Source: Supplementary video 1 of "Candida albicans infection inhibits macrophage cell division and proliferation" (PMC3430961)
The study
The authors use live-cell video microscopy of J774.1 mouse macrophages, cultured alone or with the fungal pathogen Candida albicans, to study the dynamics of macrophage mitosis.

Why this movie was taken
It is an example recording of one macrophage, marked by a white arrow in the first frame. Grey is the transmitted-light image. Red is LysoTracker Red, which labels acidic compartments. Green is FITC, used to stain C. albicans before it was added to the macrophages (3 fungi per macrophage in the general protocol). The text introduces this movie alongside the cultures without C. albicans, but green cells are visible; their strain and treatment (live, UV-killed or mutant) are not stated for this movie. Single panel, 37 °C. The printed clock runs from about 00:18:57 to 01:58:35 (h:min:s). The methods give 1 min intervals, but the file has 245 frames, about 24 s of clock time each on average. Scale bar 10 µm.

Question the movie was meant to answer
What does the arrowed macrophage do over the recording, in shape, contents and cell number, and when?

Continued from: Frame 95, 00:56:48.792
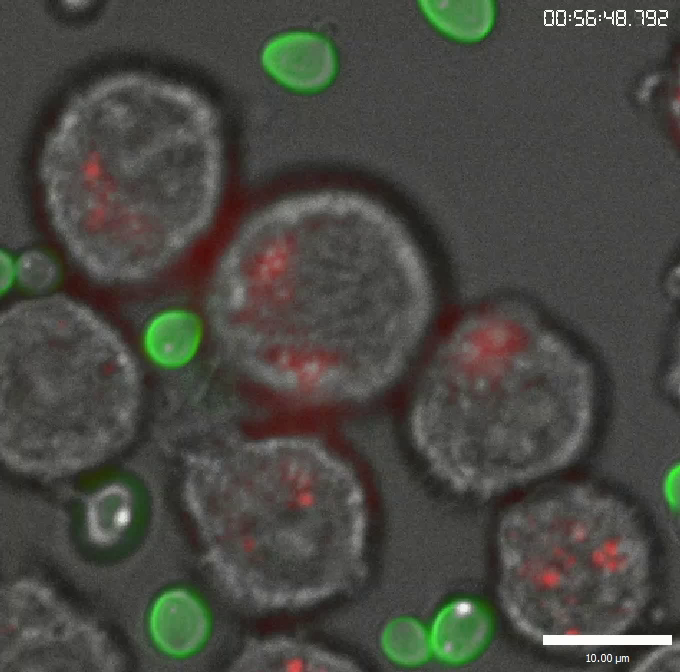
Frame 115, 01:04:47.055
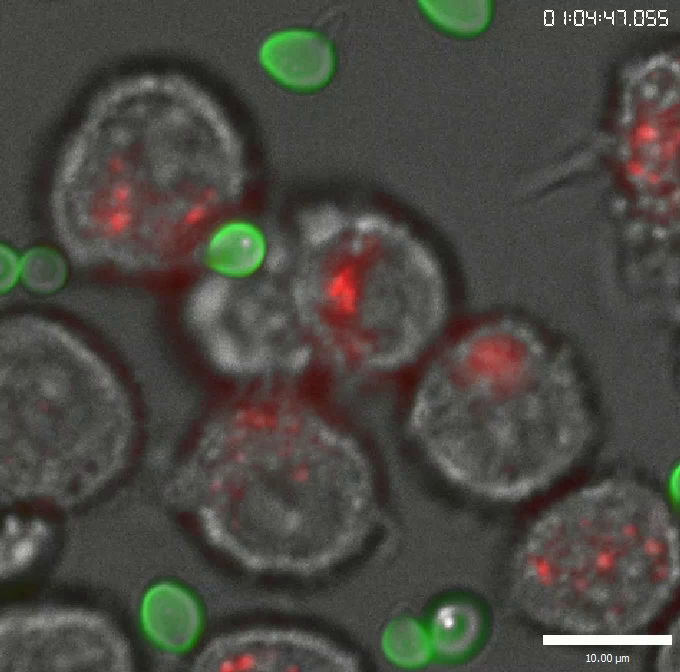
The arrowed macrophage divides. One minute in it is still single, and the striations sharpen into a fan across its cleared centre, lying roughly along the later division axis; they could be spindle fibres or organelles aligned along them. By 00:58:48 the cell has stretched to about 18 µm and a pale lobe swells on the side facing the yeast. A notch follows at 00:59:48, and by 01:00:48 a cleft separates two rounded bodies, as expected when an actomyosin ring constricts between segregated chromosomes. The sharper body is then about 13 µm across, half the parent's volume, and about 12 µm at the end. Blebs swell on the paler daughter and later on its sister, probably from cortical tension and pressure during furrowing. Separation is not shown to be complete.

The acidic vesicles lie mostly in the sharper daughter, condensing after 01:01:48 into a bright patch facing its sister. Inheritance looks unequal, though the paler daughter may lie partly out of focus.

My earlier preference for interphase was wrong for at least the last minutes before cleavage; that clear area was probably spindle territory.

The yeast lodges between the dividing cell and a neighbouring macrophage and stays there about five minutes, perhaps trapped or bound, but without a visible cup. The free yeast's FITC-free outgrowth lengthens from about 1.5 to 2.5 µm, more like a germ tube than a bud.

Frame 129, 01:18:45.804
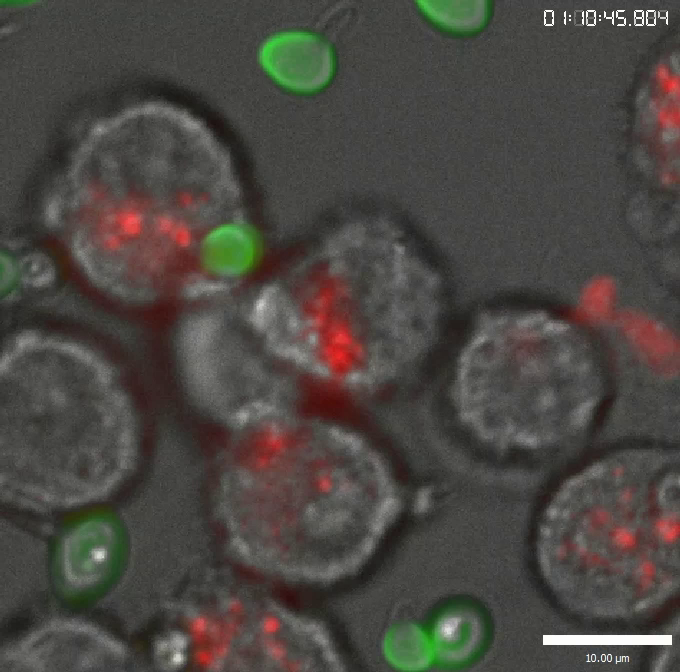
The two daughters leave their blebbing phase. Over about six minutes (the printed clock reads 01:10:45), blebs persist for two to three minutes, then subside, as expected when cortical tension falls after furrowing. The sharper daughter loses its smooth rim, and its LysoTracker-positive patch extends within two minutes into a band across the cell on its sister-facing side, probably packed beside a reforming nucleus. The paler sister becomes smooth and featureless as the sharper one overlaps it, so depth rather than unequal inheritance may explain its scant label. Abscission is unresolved.

The macrophage beyond the touching neighbour probably engulfs a yeast at its outer edge. The yeast's FITC is bright until 01:06:46 and gone by 01:09:46, while a sharp ring-like body remains within the cell's outline, near LysoTracker-positive vesicles. A macrophage lower down ruffles against another yeast, but that one loses FITC as it blurs into a bright blob, so defocus explains it equally well.

The touching neighbour loses its acidic patch and, in the last minute, shrinks to about 12 µm and separates. Diffuse LysoTracker-positive bodies appear just outside it; expulsion or drifting debris could explain them.

The free yeast's FITC-free tube lengthens by roughly another 1 µm, supporting a germ tube. The lodged yeast stays put, its FITC only beginning to dim, without a clear cup.

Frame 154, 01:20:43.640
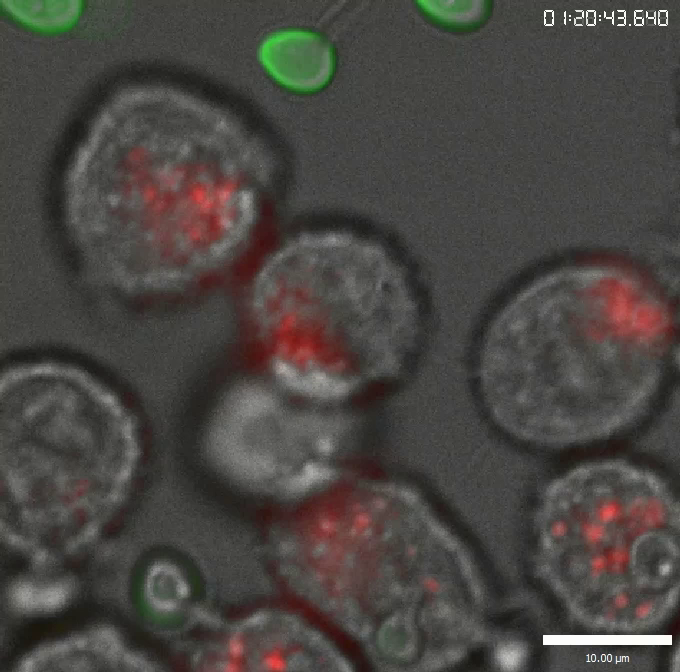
A neighbouring macrophage probably engulfs the lodged yeast. The yeast lies within its outline by 01:11:45 as its FITC dims, and FITC is gone by 01:12:45, leaving a ring-like body with LysoTracker-positive vesicles massed beside it. Acidification would quench FITC and suit phagosome–lysosome encounter; the ring stays sharp, so defocus is a weaker explanation. The ring then becomes indistinct. The left-hand neighbour spreads over the large oval yeast from about 01:15:45, and that yeast's FITC disappears within two minutes, but the area blurs, so uptake is only suggested. In the last two minutes the macrophage below elongates over the mother–bud pair, one of which carries a FITC-free loop, and a faintly stained body appears within its outline, so it is probably engulfing at least one of them. The yeast lower down that had blurred is still outside, now with a tube.

The daughters stay in contact. At 01:18:44 the sharper one overlaps its sister, then rounds to about 13 µm as the pair swings round. Its acidic vesicles still face the sister, perhaps gathered by a centrosome near the division bridge; abscission remains unresolved.

The touching neighbour stretches toward the diffuse acidic bodies, then rounds up larger with a LysoTracker patch inside that edge, so my expulsion idea now looks less likely than its own vesicles returning to focus. The free yeast's tube reaches beyond the field, supporting a growing germ tube.

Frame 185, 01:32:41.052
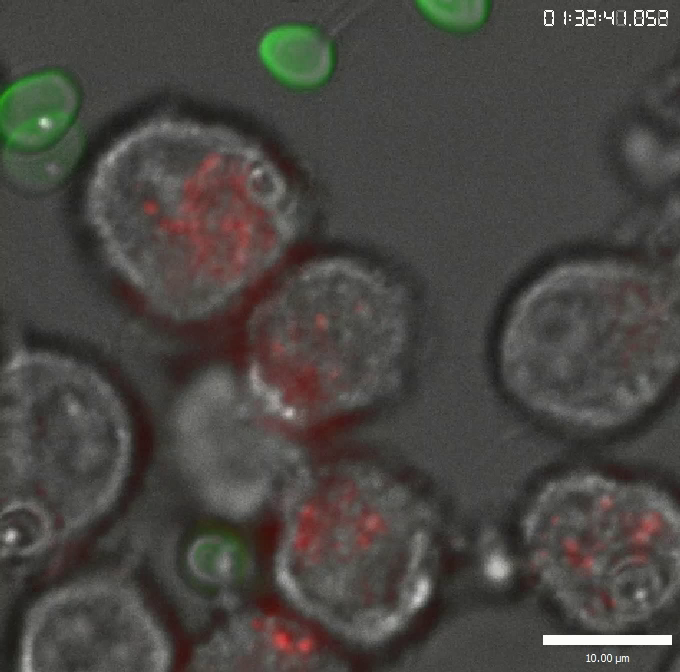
Division has left two rounded daughters that both carry acidic vesicles. The paler one comes into focus at 01:22:43, and by 01:24:42 it is granular, about 12–13 µm across, with LysoTracker-positive puncta mainly facing its sister. Depth, rather than unequal inheritance, therefore explains most of its earlier lack of label. It then turns smooth again as the sisters overlap. The sharper daughter's dense patch loosens into puncta and dims, probably through dispersal as microtubules reorganise, or defocus. No bridge is visible, but abscission cannot be confirmed.

The left-hand neighbour now holds a fungus, probably the oval yeast it spread over: a bright body lies within its lower edge by 01:22:43 and is a clear ring by 01:24:42, then stays. Another ring persists in the macrophage touching the sharper daughter, supporting uptake. The macrophage below also keeps a ring inside its outline, so it has probably engulfed one of the pair, while a FITC-stained fungus with a long, unstained tube remains outside against it. None of these rings gains a complete LysoTracker rim.

FITC on free yeasts comes and goes with focus, and in related recordings FITC-stained C. albicans could be seen together with LysoTracker in macrophage phagosomes (PMC3305454), so FITC loss alone is weak evidence of acidification.

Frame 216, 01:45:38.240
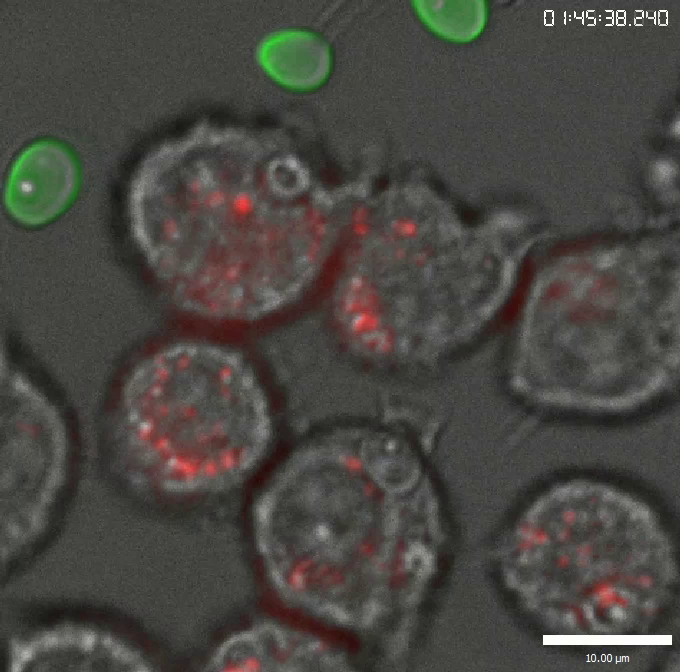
The daughters part and take up separate lives. They touch until about 01:39:39; by 01:40:39 their rims lie nearly 4 µm apart, against about 2 µm for macrophages in contact, and the gap widens to 7–8 µm by 01:45:38. No bridge is visible, so abscission is probably complete, although a thin, out-of-focus bridge could remain. The paler sister refocuses and fills with bright LysoTracker-positive vesicles, finally arranged around a clearer centre that is probably its nucleus; this confirms that both inherited acidic compartments. The other daughter keeps a vesicle cluster on one side, then widens to 13–14 µm and ruffles, suggesting interphase actin activity is returning.

The macrophage below captures the tube-bearing fungus outside it. From 01:34:40 the fungus rises on its unstained tube, whose far end lies in the macrophage, and by 01:36:40 a thick process joins the two as FITC fades. From 01:38:39 ring-like bodies and a rod lie within its outline, probably the yeast and its germ tube beside the fungus taken up earlier. The macrophage beneath it also gains a ring between 01:41:39 and 01:43:39 as another tube-bearing fungus outside disappears, suggesting uptake. Neither new ring has a complete LysoTracker rim, so phagosome acidification is unproven.

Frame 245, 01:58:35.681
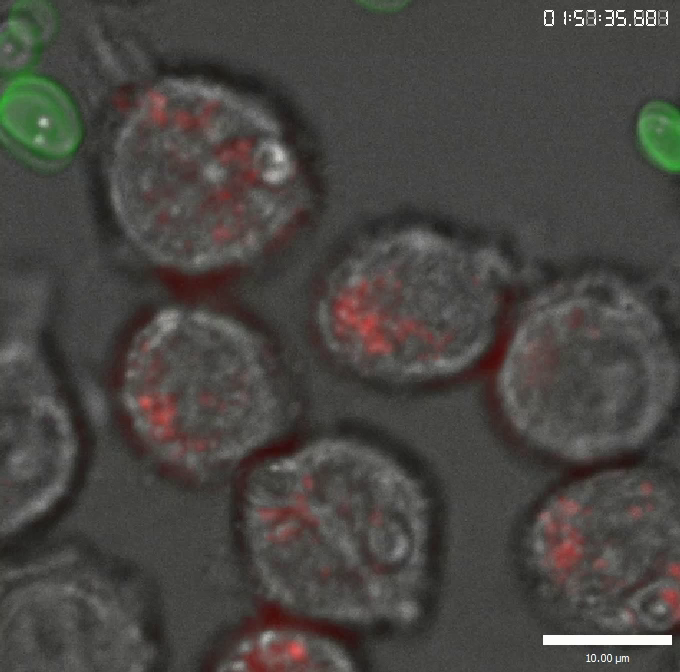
The daughters now behave as two independent macrophages. They drift back into contact by 01:53:36 and stay so for about a minute, then part again, leaving their rims about 4–6 µm apart with no visible bridge, strengthening the case for completed abscission. The sister that had been paler gathers its ring of LysoTracker-positive vesicles into a patch on the side away from the other daughter, brightest at 01:53:36 and smaller afterwards. Its sister rounds to about 12 µm, then ends oval, with vesicles on one side. Both probably cluster lysosomes by microtubule transport beside interphase nuclei. No fungus is visible in either daughter, so the arrowed cell's recorded outcome is division, with elongation at 00:58:48 and cleavage from 00:59:48, without visible uptake.

Neighbours keep their prey. In the macrophage below, one ring moves around the periphery while another persists, through phagosome transport or cell rotation. In the macrophage beneath it, LysoTracker signal overlaps a ring at 01:49:37 and 01:53:36, the best hint yet of phagosome acidification, although vesicles above or below it could overlap too.

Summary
J774.1 macrophages carry a motile pool of acidic vesicles, engulf prey by actin-driven reshaping and still divide. The arrowed macrophage began as one round cell about 16 µm across. By 00:24:55 its LysoTracker-positive vesicles had split into two groups, probably through microtubule motors, and by 00:49:50 into three around a smooth, vesicle-poor area. At 00:56:48 they were pushed aside from a wide centre crossed by faint striations, probably spindle territory. The cell had elongated by 00:58:48, was notched at 00:59:48 and was cleft in two at 01:00:48, as expected of an actomyosin ring. Both daughters blebbed, then calmed after about 01:07. They stayed in contact until about 01:39:39 and were apart by 01:40:39 with no visible bridge. They touched again at 01:53:36, then separated. Each kept acidic vesicles.

Neighbours meanwhile probed passing yeasts, at first without capture. From about 01:07 several probably engulfed fungi, which appeared inside them as rings with little or no FITC. Free fungi grew FITC-free tubes, one starting as a knob by 00:51:49, so at least some were probably alive and germinating.

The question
The arrowed macrophage divides once: one round cell becomes two daughters of about 12–14 µm, each with LysoTracker-positive vesicles and no visible fungus. It is single at 00:18:57, 00:28:54 and 00:39:52, elongating at 00:58:48, cleaving at 00:59:48–01:00:48, plainly two-lobed and blebbing at 01:04:47, and two separate cells at 01:58:35.

The movie answers clearly for shape, cell number and the time of cleavage. It answers partly for contents, because depth changes hide vesicles, notably in the paler daughter. It cannot date mitotic entry or chromosome segregation: striations show only from 00:56:48, no chromosomes are resolved, and abscission is only inferred from the gap seen from 01:40:39.

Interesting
1. The acidic vesicles split into groups about 35 minutes before cleavage. Just before division the two main groups lay nearly at right angles to the later division axis, which argues against simple sorting to the two spindle poles; interphase clustering, or exclusion around a spindle, fits better. Confidence is low, since the cell may rotate. A histone reporter with labelled tubulin, filmed in three dimensions, would date it.

2. One daughter's vesicles massed on the side facing its sister just after cleavage (01:04:47). Centrosome movement toward the bridge could gather lysosomes there before abscission. The position is clear in one daughter; the cause is a guess. Labelled centrosomes and dynein inhibition would test it.

3. A yeast lodged against the dividing cell was probably taken up by its neighbour instead. Division may reduce phagocytosis, or the neighbour may simply have had better contact. Confidence is low from one event. Measuring uptake of fungi bound to mitotic and interphase cells, with outside-only staining to prove internalisation, would separate these. A pH-sensitive fungal label would show whether the FITC-poor rings lie in acidified phagosomes.

